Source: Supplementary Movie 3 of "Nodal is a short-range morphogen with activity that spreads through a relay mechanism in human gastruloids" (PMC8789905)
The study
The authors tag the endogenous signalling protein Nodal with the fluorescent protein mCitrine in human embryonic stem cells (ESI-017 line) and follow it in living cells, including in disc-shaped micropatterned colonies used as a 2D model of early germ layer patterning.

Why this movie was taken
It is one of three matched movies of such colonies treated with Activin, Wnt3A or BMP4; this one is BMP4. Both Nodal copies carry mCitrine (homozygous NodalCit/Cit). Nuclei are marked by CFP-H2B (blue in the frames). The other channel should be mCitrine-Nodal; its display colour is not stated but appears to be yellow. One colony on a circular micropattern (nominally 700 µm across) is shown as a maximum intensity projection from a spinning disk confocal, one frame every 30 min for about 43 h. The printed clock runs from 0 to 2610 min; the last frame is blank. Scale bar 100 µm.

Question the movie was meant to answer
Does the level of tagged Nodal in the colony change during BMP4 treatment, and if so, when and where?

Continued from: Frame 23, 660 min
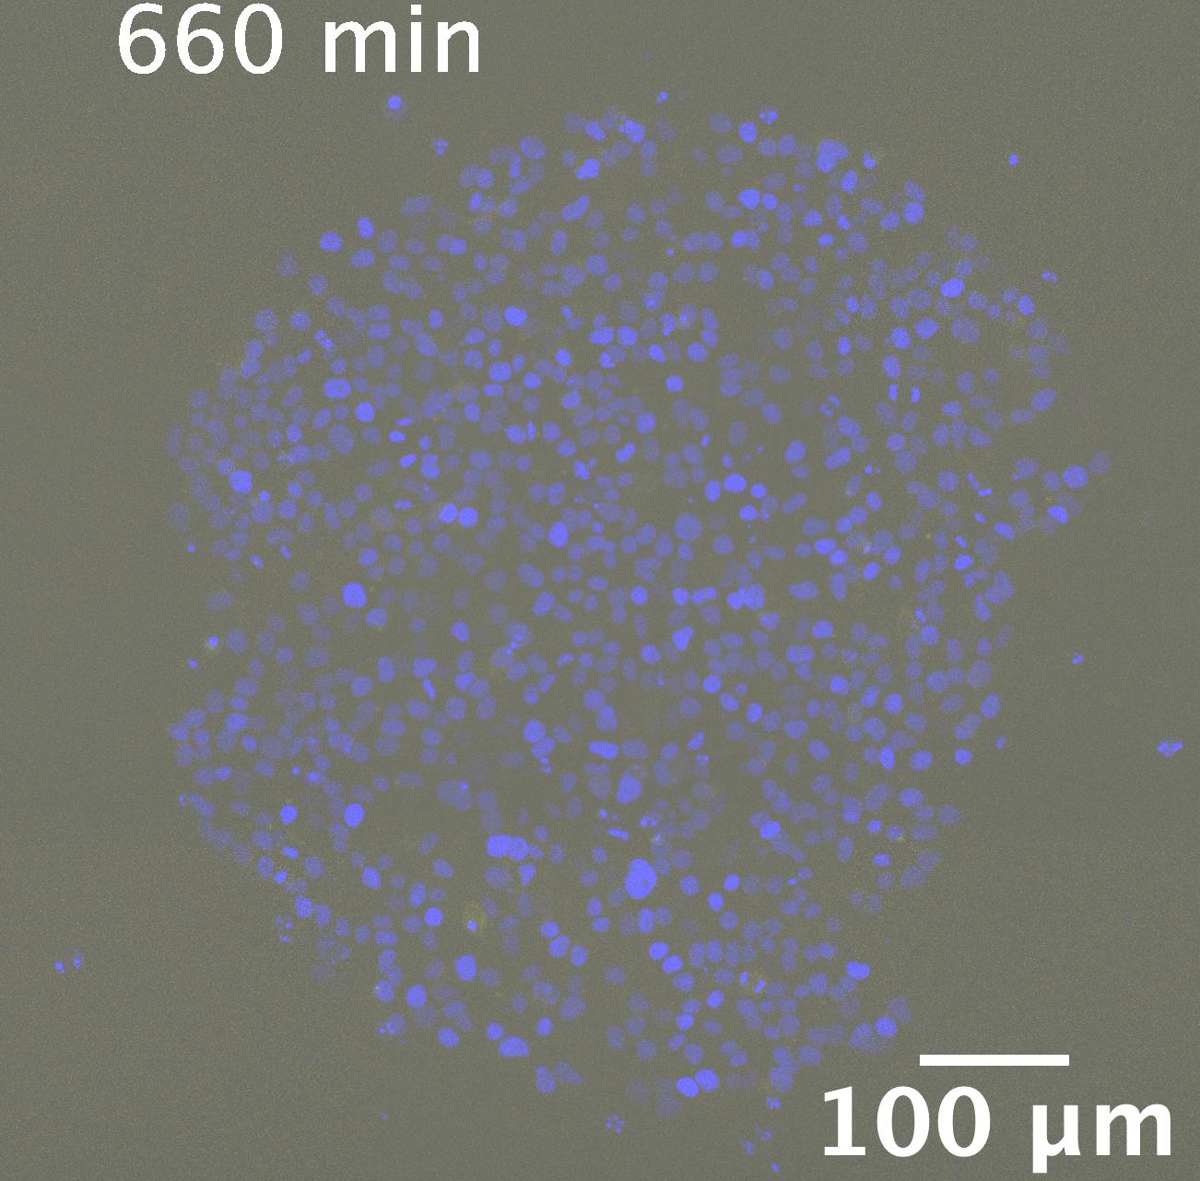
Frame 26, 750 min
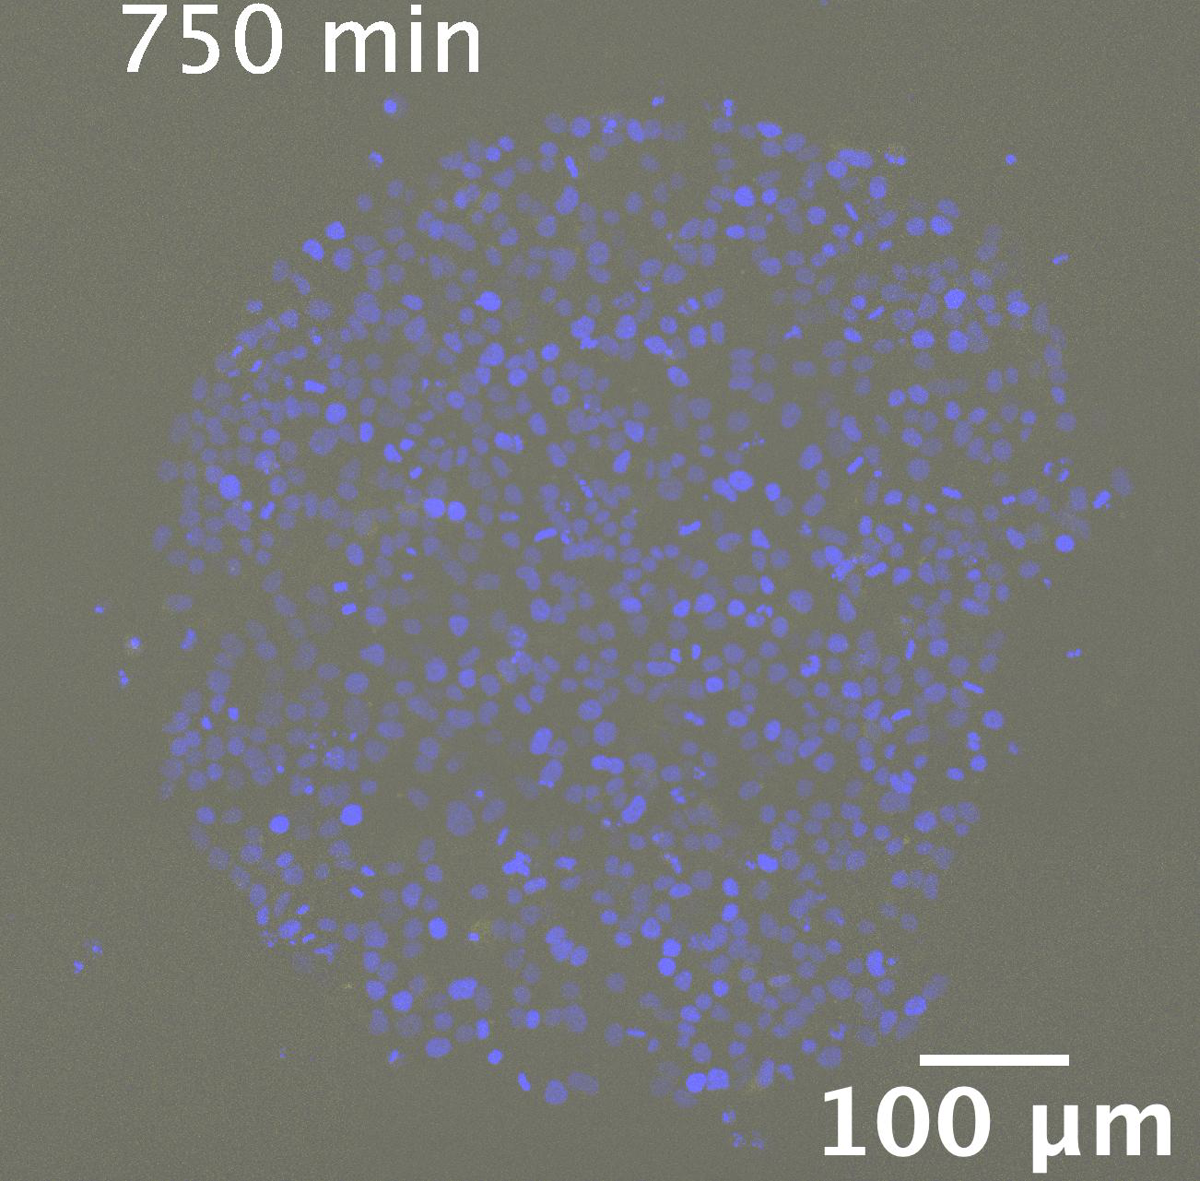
The colony is still proliferating and refilling parts of its disc, but its cells show no mCitrine-Nodal rise at 12.5 h, at the margin or in the interior. On the left, nuclei occupy more of the notch and the edge advances by one to two nuclear widths; on the right, cells begin to fill the gap between the two upper lobes. Spreading and cell addition probably now balance tension there, although the lower-right indentation remains.

Mitotic figures look more abundant than at 660 min: one central metaphase plate at 720 min has separated into two chromatin sets by 750 min. In the lower interior, two touching nuclei become a multi-armed chromatin mass, possibly a binucleate cell entering multipolar mitosis, though death is possible. The oversized nucleus disappears between 690 and 720 min, leaving an irregular mass nearby, so it may have entered mitosis or died.

A weakly mCitrine-positive body at the left edge drifts out of the colony, supporting autofluorescence from a shed, dying cell.

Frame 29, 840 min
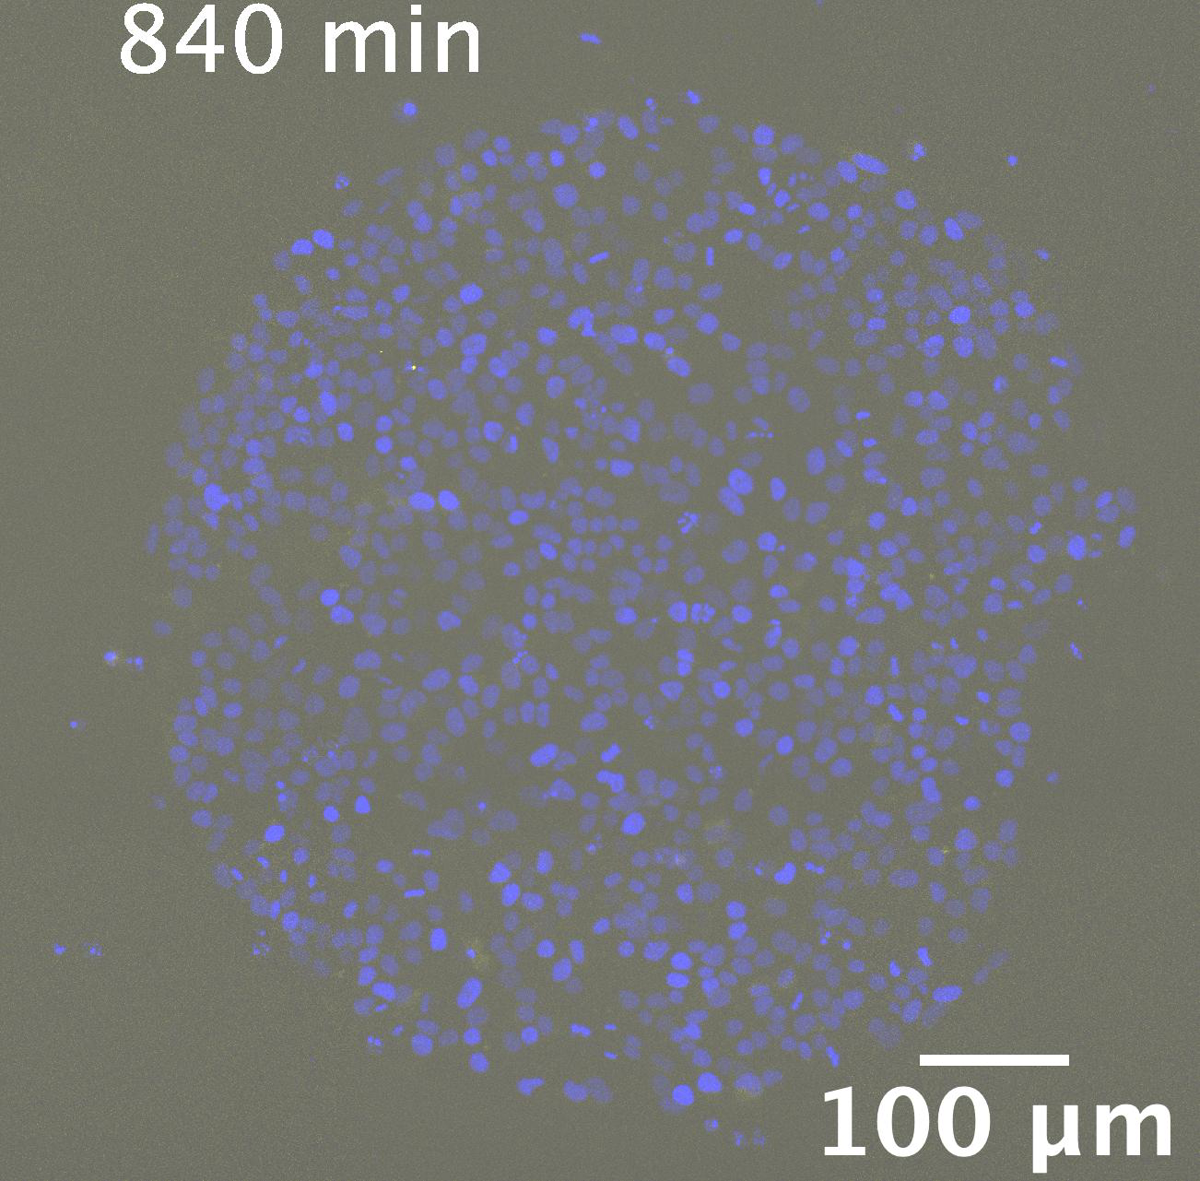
The colony is regaining ground along its right and lower-right flanks but still shows no mCitrine-Nodal rise at 14 h. CFP-H2B nuclei there move outward by about one to three nuclear widths, steadily, so the indentation that lingered at 750 min is getting shallower. The contraction is therefore largely reversible on this side too. Spreading cells, pushed by new neighbours from division, probably now outweigh junctional tension. Elsewhere the edge barely moves, and nuclei still leave shifting gaps without forming a ring.

The multi-armed chromatin mass in the lower interior was dividing rather than dying: it becomes a clear three-armed plate at 780 min, then splits into separate compact masses by 810 min that persist at 840 min. This fits multipolar mitosis, likely to yield aneuploid daughters.

Weak mCitrine patches remain isolated, and the brightest new spot is a pinpoint far smaller than a cell, seen only at 840 min, so neither suggests coordinated Nodal induction.

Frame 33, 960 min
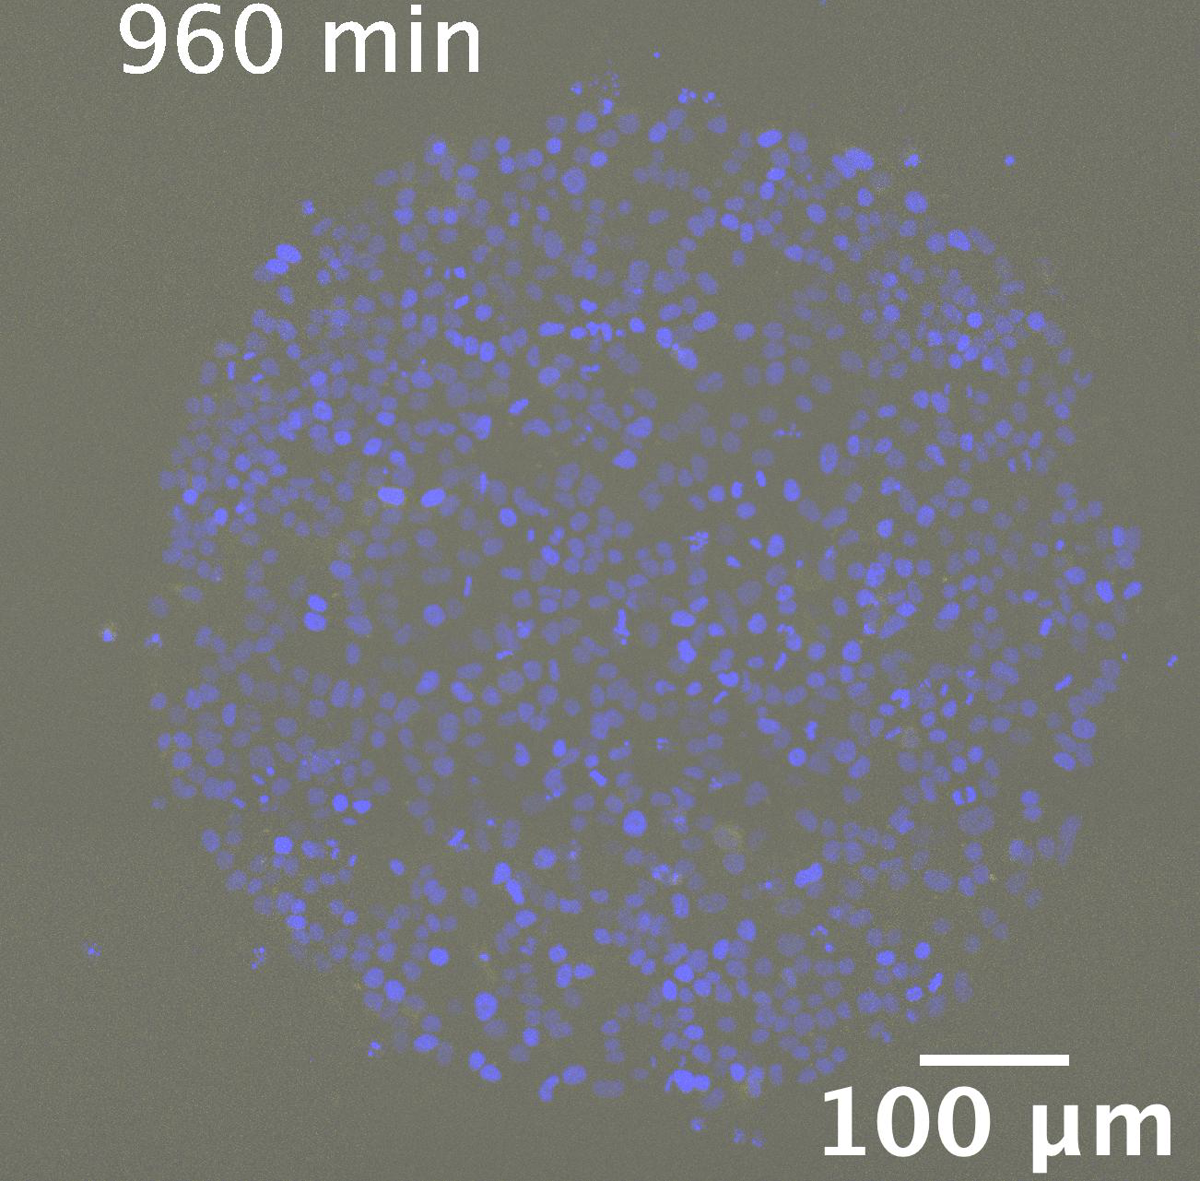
The colony keeps reclaiming its disc, with no coordinated rise in mCitrine-Nodal at 16 h. On the right and lower-right flanks, CFP-H2B nuclei advance by about 25–30 µm, some two nuclear widths, largely filling the indentation below the right-hand lobe. Cells are probably spreading while division supplies more, rather than merely relaxing after contraction. The outline becomes rounder, and the sheet starts to pattern mechanically: nuclei now pack more densely in the outer zone than in the interior, about 35 against 26–30 per 10,000 µm², so crowding builds where ground is regained rather than in the centre.

Right of centre, a metaphase plate at 900 min separates by 930 min, and a neighbour forms its own plate by 960 min, so proliferation continues. Not all condensed chromatin progresses: nearby, one multi-lobed mass persists throughout these two hours, suggesting mitotic arrest or a dying, fragmented nucleus.

In the lower interior, one weak mCitrine patch surrounds a large intact nucleus throughout, more like a living cell than debris, yet it recruits no neighbours. BMP4 exposure and active cycling have therefore not yet produced a detectable coordinated Nodal response, though weak production remains possible.

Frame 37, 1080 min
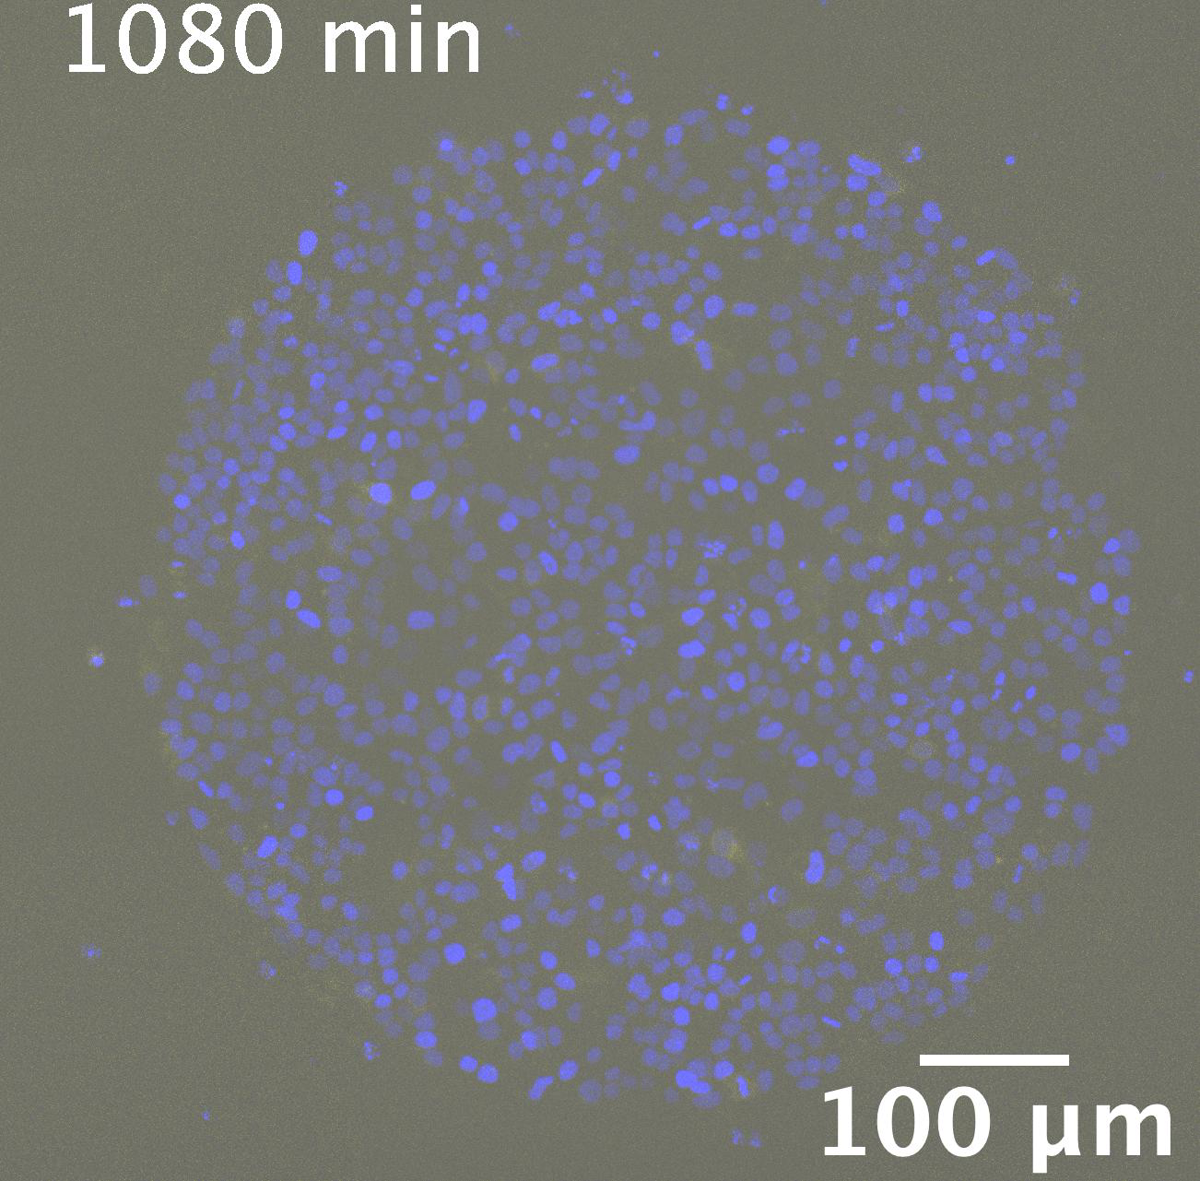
The cells show no convincing Nodal response at 18 h, and what weak mCitrine they have is no stronger at the margin than inside. Patches persist over successive frames beside the left indentation and appear near the upper-right margin, yet similar patches lie in the interior, including the lower-interior one around an intact nucleus and one beside a bright CFP-H2B nucleus. Scattered, weakly producing cells are possible, as is autofluorescence from stressed or dying cells; a coordinated relay should recruit neighbours, and none do.

Recovery of the disc has slowed. The lower-right flank is largely holding its regained ground, while nuclei along the upper-left margin shift inward and along the edge by one or two nuclear widths, so spreading and tension are probably near balance. The outer zone stays more crowded than the interior, where gaps remain between nuclei.

In the upper-left interior, a metaphase plate seen at 990 and 1020 min has separated into two chromatin sets by 1050 min. By contrast, the multi-lobed mass near the centre still has not divided after four hours, making arrest or death more likely than slow mitosis.

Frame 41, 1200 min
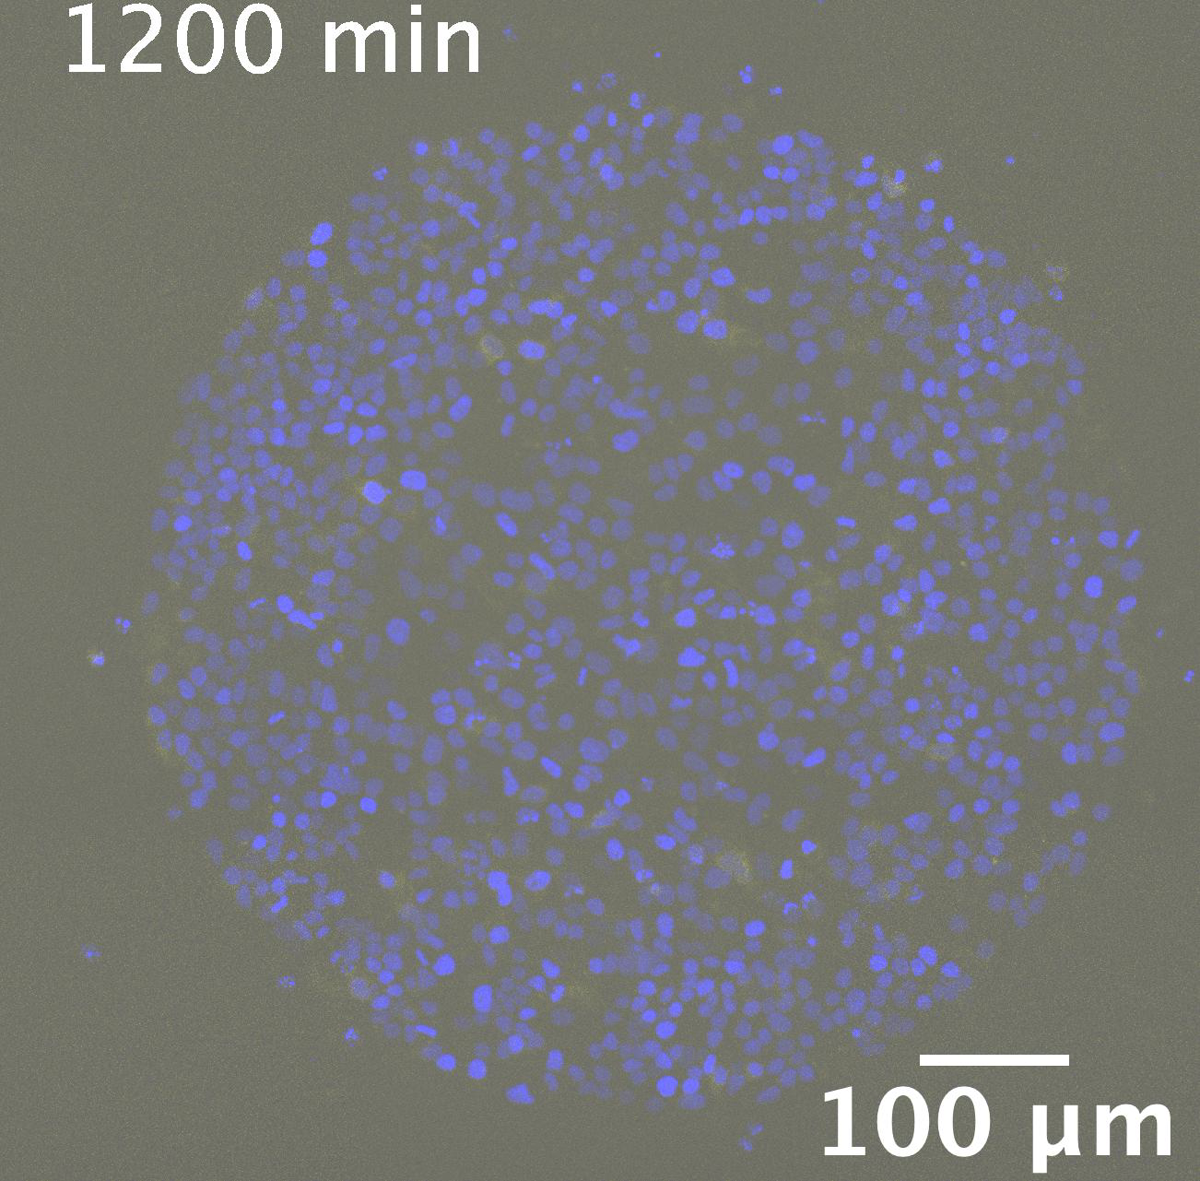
The cells now begin a weak, colony-wide rise in mCitrine, though at 20 h it amounts to no spatial pattern. Averaged over many cells, the signal climbs clearly faster between 1080 and 1200 min than in the hours before, and it does so in the centre as much as in the outer zone. Many dim cells must therefore contribute, not just the visible patches, such as one outlining a cell in the upper-left interior or those along the left edge. This probably marks the first low Nodal production, before any positional cue selects a zone; rising autofluorescence is an alternative. The upper-right patches lie among shed nuclei and fragments, so those remain doubtful, and no marginal band has formed.

The right flank edges outward by about one nuclear width while the left holds, so spreading slightly outweighs tension there, although the upper-right indentation persists. In the lower interior, a large nucleus condenses between 1110 and 1170 min, and two smaller bodies lie there by 1200 min, probably a division. The central multi-lobed mass remains undivided after six hours, further favouring arrest or death.

